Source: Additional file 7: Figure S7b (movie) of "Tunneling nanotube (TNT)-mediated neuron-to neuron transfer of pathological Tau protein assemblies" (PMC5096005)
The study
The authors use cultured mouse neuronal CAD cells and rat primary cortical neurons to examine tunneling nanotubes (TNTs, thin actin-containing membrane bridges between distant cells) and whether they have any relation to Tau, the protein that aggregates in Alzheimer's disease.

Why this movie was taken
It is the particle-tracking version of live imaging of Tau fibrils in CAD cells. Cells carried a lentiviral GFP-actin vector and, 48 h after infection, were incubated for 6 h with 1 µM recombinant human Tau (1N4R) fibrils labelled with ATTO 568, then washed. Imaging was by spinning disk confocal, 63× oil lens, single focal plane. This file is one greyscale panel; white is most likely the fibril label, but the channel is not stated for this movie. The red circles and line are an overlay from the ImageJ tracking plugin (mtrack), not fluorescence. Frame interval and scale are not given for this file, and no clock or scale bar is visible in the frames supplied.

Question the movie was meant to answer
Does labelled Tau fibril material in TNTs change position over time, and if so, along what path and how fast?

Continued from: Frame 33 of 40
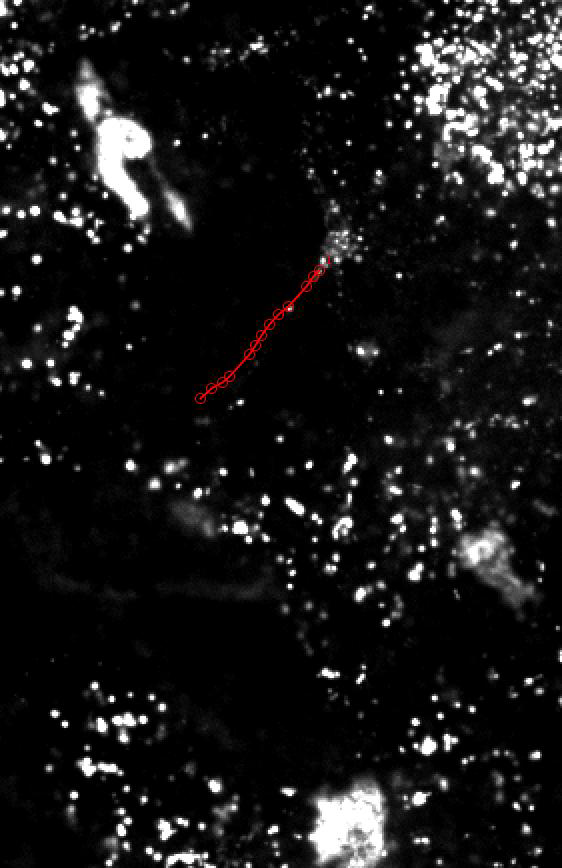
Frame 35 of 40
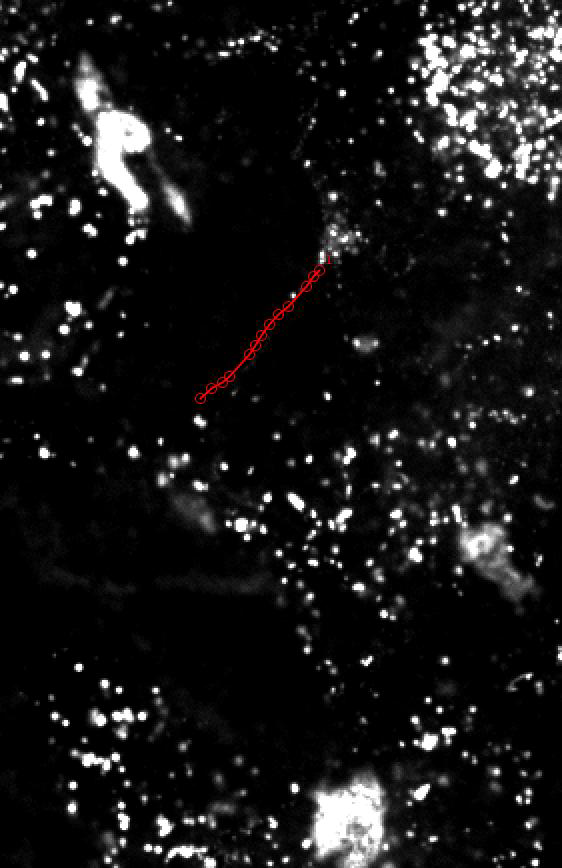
The marked Tau carrier reaches the tail of the fine-punctum cluster while its companion follows. The lead spot gains only about one of its own diameters beyond drift over two frames, and by the end it touches the bright punctum at the tip of the tail; the track gains no point. It could be docking, tethered or simply overlapping. The rear punctum gains roughly one to two of its own diameters along the path after drift correction, narrowing the gap that had been widening. Separate starts and stops on one line fit motor-driven cargo on a shared thin process, although a support that bends or shortens could also bring them closer. Entry into a cell is still not shown.

Toward the lower patch, the mid-row Tau group disappears and puncta sharpen nearer the central patch, where dim, blurred spots already lay, then thin out again. Inward movement is possible, but refocusing explains this as well, so the outward sequence I suggested last time is less secure.

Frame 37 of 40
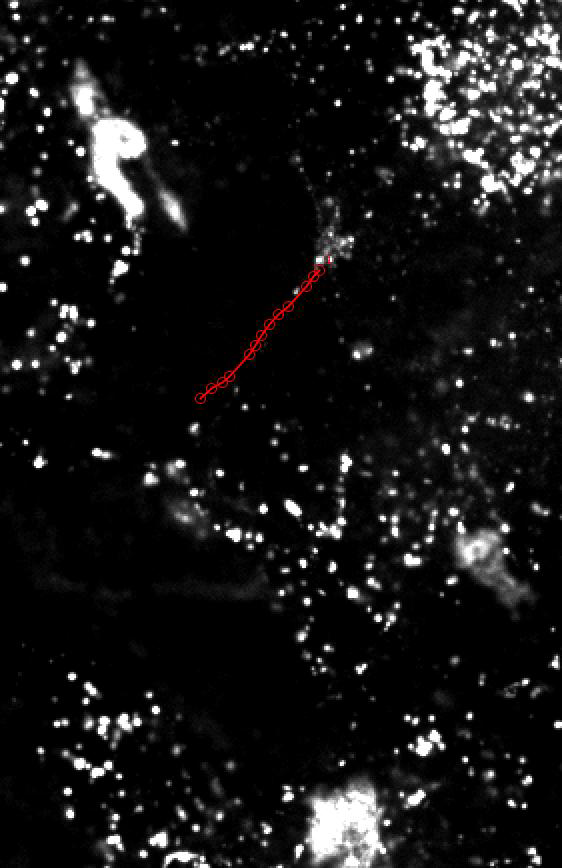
The marked Tau carrier can no longer be told apart from the bright punctum at the tip of the fine-punctum cluster, which moves only with the drift, so it has merged with it in the image, probably by docking or close packing, though fusion or loss of focus would look alike. No track point is added and uptake by a cell is not shown. The companion keeps closing in: it moves slightly forward while the large masses drift back along the path, a real gain of about two to three of its own diameters spread evenly over both frames. Slow, continued approach suits motor-driven cargo on one line, though a shortening support would look similar.

Below the curved mass, loose Tau puncta draw into a chain within one frame, its outer end a blurred streak; fine beads then link it to the mass. Vesicles moving outward along a thin extension could produce this, although focus may contribute. In the central patch, puncta align into a straight row, as on a shared track or cell edge. Toward the lower patch, the outer puncta briefly lengthen the chain, then fade, leaving transport there unresolved.

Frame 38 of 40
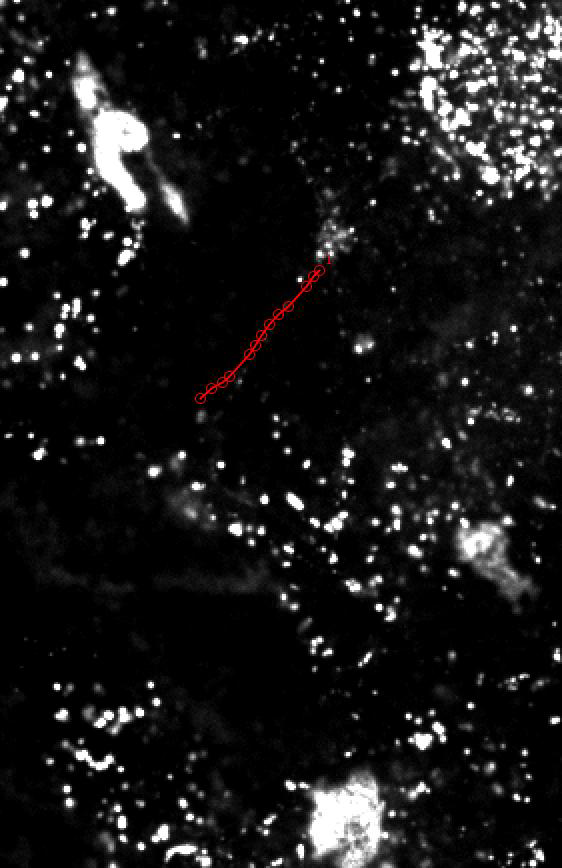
The companion creeps toward the Tau now packed at the tip of the fine-punctum cluster, more slowly than it first appears. The large masses drift forward along the path, accounting for about half of its shift and leaving a gain of about one diameter, much the same rate as in the frames before. The cluster's tip, where the marked carrier merged, moves only with the drift, and the track gains no point. Near the path's start, a punctum in the central cell's margin advances beyond drift but loses about half its brightness, so a focal change is as likely as movement toward the process.

Below the curved mass, the chain loses its outer streak and its puncta compact toward the mass. The outward extension I suggested was therefore brief, or partly focal. The straight row in the central patch also breaks up, so any shared alignment there was short-lived.

Toward the lower patch, a bright punctum gives way to a dim streak while a compact group sharpens just beyond it. Outward movement is possible, but neighbouring spots brighten in place, so refocusing probably contributes.

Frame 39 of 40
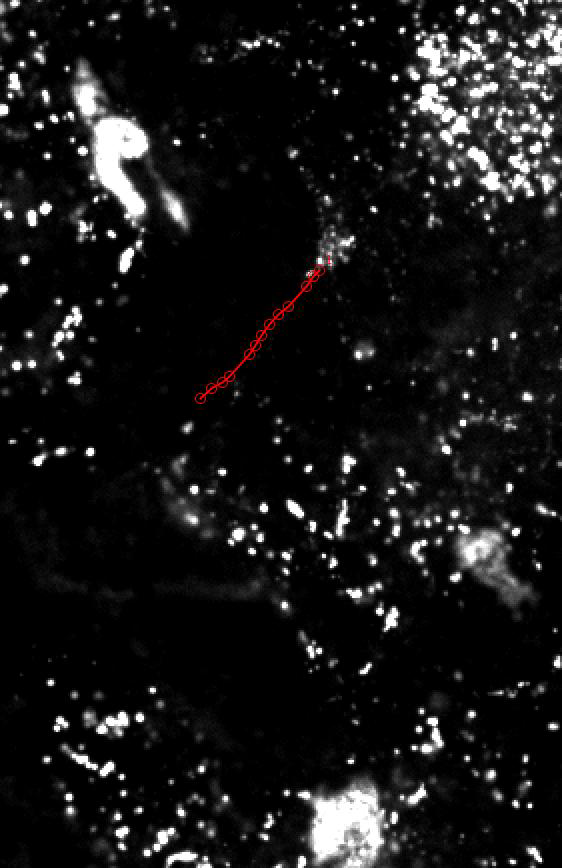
The companion Tau carrier makes a clear run toward the tip of the fine-punctum cluster, where the marked carrier merged. It advances two to three of its own diameters along the path while the large masses drift partly backward, so its real gain exceeds its apparent shift and cuts the remaining gap by about two-fifths. The cluster's tip moves only with the drift, which suits motor-driven cargo approaching a stationary partner, although a shortening support remains possible. Neither fusion nor entry into a cell is shown.

Near the path's start, the punctum in the central cell's margin moves back beyond drift and brightens again, and a dimmer one at the process's base slips back too, so no further carrier has entered the line.

In the central patch, a loose Tau group draws out into a straight, rod-like streak, probably vesicles lining up on a shared track, or one elongated compartment. Toward the lower patch, the compact group tightens but makes no net outward progress, and only faint spots lie beyond it.

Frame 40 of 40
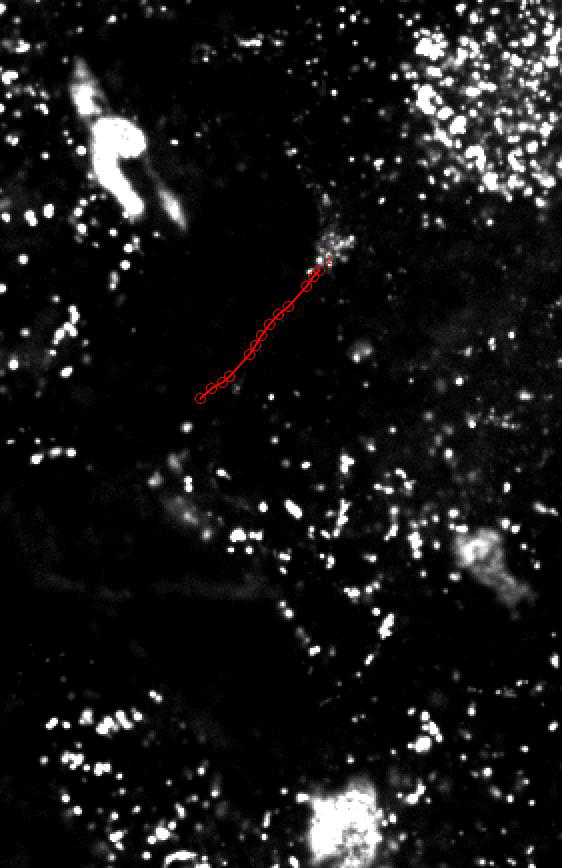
The last Tau carrier ends the movie close to the fine-punctum cluster and still inching toward it. It gains about one of its own diameters beyond drift, slower than its last run but not stalled, and stays a separate punctum; the cluster's tip moves only with the drift, so neither merging of the companion nor entry into a cell is shown. Across the movie, Tau travelled along one oblique line in runs and pauses, with carriers overtaking, meeting and separating. That favours motor-driven cargo. The companion recording still shows thin actin spanning the gap beneath this line, consistent with a TNT, though its base has slid along the central cell's edge, so some shared movement of the support is included. Without interval or scale there is no true speed.

Toward the lower patch, the compact Tau group opens into a short chain without net outward progress. On a separate line nearby, an elongated punctum moves slightly back toward the central patch while a smaller one appears behind it, perhaps split off or refocused. The central rod persists but looks beaded, favouring aligned vesicles over one elongated compartment.

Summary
CAD cells exposed to fluorescent Tau fibrils hold most of the label as separate puncta. These are likely endosomes and lysosomes, although surface-bound fibrils would look similar. Throughout, puncta in the patches regroup while the large bright masses keep their shape and only drift, as expected of inert aggregates or debris.

The clearest transport crosses the dark gap. The study's actin and Tau recording of this same field shows a thin, straight actin process there, running from the central cell's edge to an actin-rich corner of the neighbouring cell, where the fine-punctum cluster sits. Dim Tau already moves along it in frames 1-8. The first tracked punctum starts at the base at frame 8, advances with two others to frame 14, then most likely runs ahead and reaches the cluster by frame 17. From frame 15-16 the track follows a dimmer carrier, which advances in steps and merges with the cluster's tip by frame 36. A bright companion starts and stops separately, passes no one, and is still inching in at frame 40. Toward the lower patch, Tau chains form and break in a broad actin-rich zone between two cells, without secure net transport. Frame interval is unknown, so frame numbers are the only times available.

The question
Yes for position and path, no for true speed. Tau-labelled material moves along one nearly straight, oblique path on the actin process, well beyond drift (frames 8-17, 21-25, 28-33, 34-39). After drift correction the dimmer carrier and the companion each average about one punctum diameter (width at half height) per frame, with runs and pauses. The first tracked punctum covered about thirty diameters in nine frames, most of it in two single-frame jumps. The drawn track joins two carriers, so its overall length should not be read as one particle's run.

The movie gives no speed without interval or scale. The actin process fits a TNT, but nothing shows that it is open-ended, that Tau lies inside rather than on it, or that Tau enters the neighbouring cell.

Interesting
1. Several carriers share a line but move independently, and one most likely overtakes another (frames 14-17, 21-22, 28-33, 39). This could mean separate motor-driven vesicles rather than a sliding process. Fairly sure; the process also swings sideways and may contribute to shared steps, as around frame 14. Test: image an endolysosomal marker with GFP-actin at faster rates, with acute myosin or microtubule inhibition.

2. Two carriers stop at the cluster's tip (frames 17 and 36) and merge with it in the image, while the companion nears it. A closed tip, dense cortical actin or docking could hold cargo there. Sure of the stop, unsure of the cause. Test: longer three-dimensional imaging with a membrane dye, and separately labelled donor and acceptor cells to detect entry.

3. At frame 8 a single brighter punctum at the base of the process gives way to two of similar brightness, which then travel apart (frames 8-17). A compartment may have divided as its cargo loaded onto the process. Low confidence; overlapping vesicles would look the same. Test: faster z-stacks with endosome markers, and trypan blue quenching of surface label.

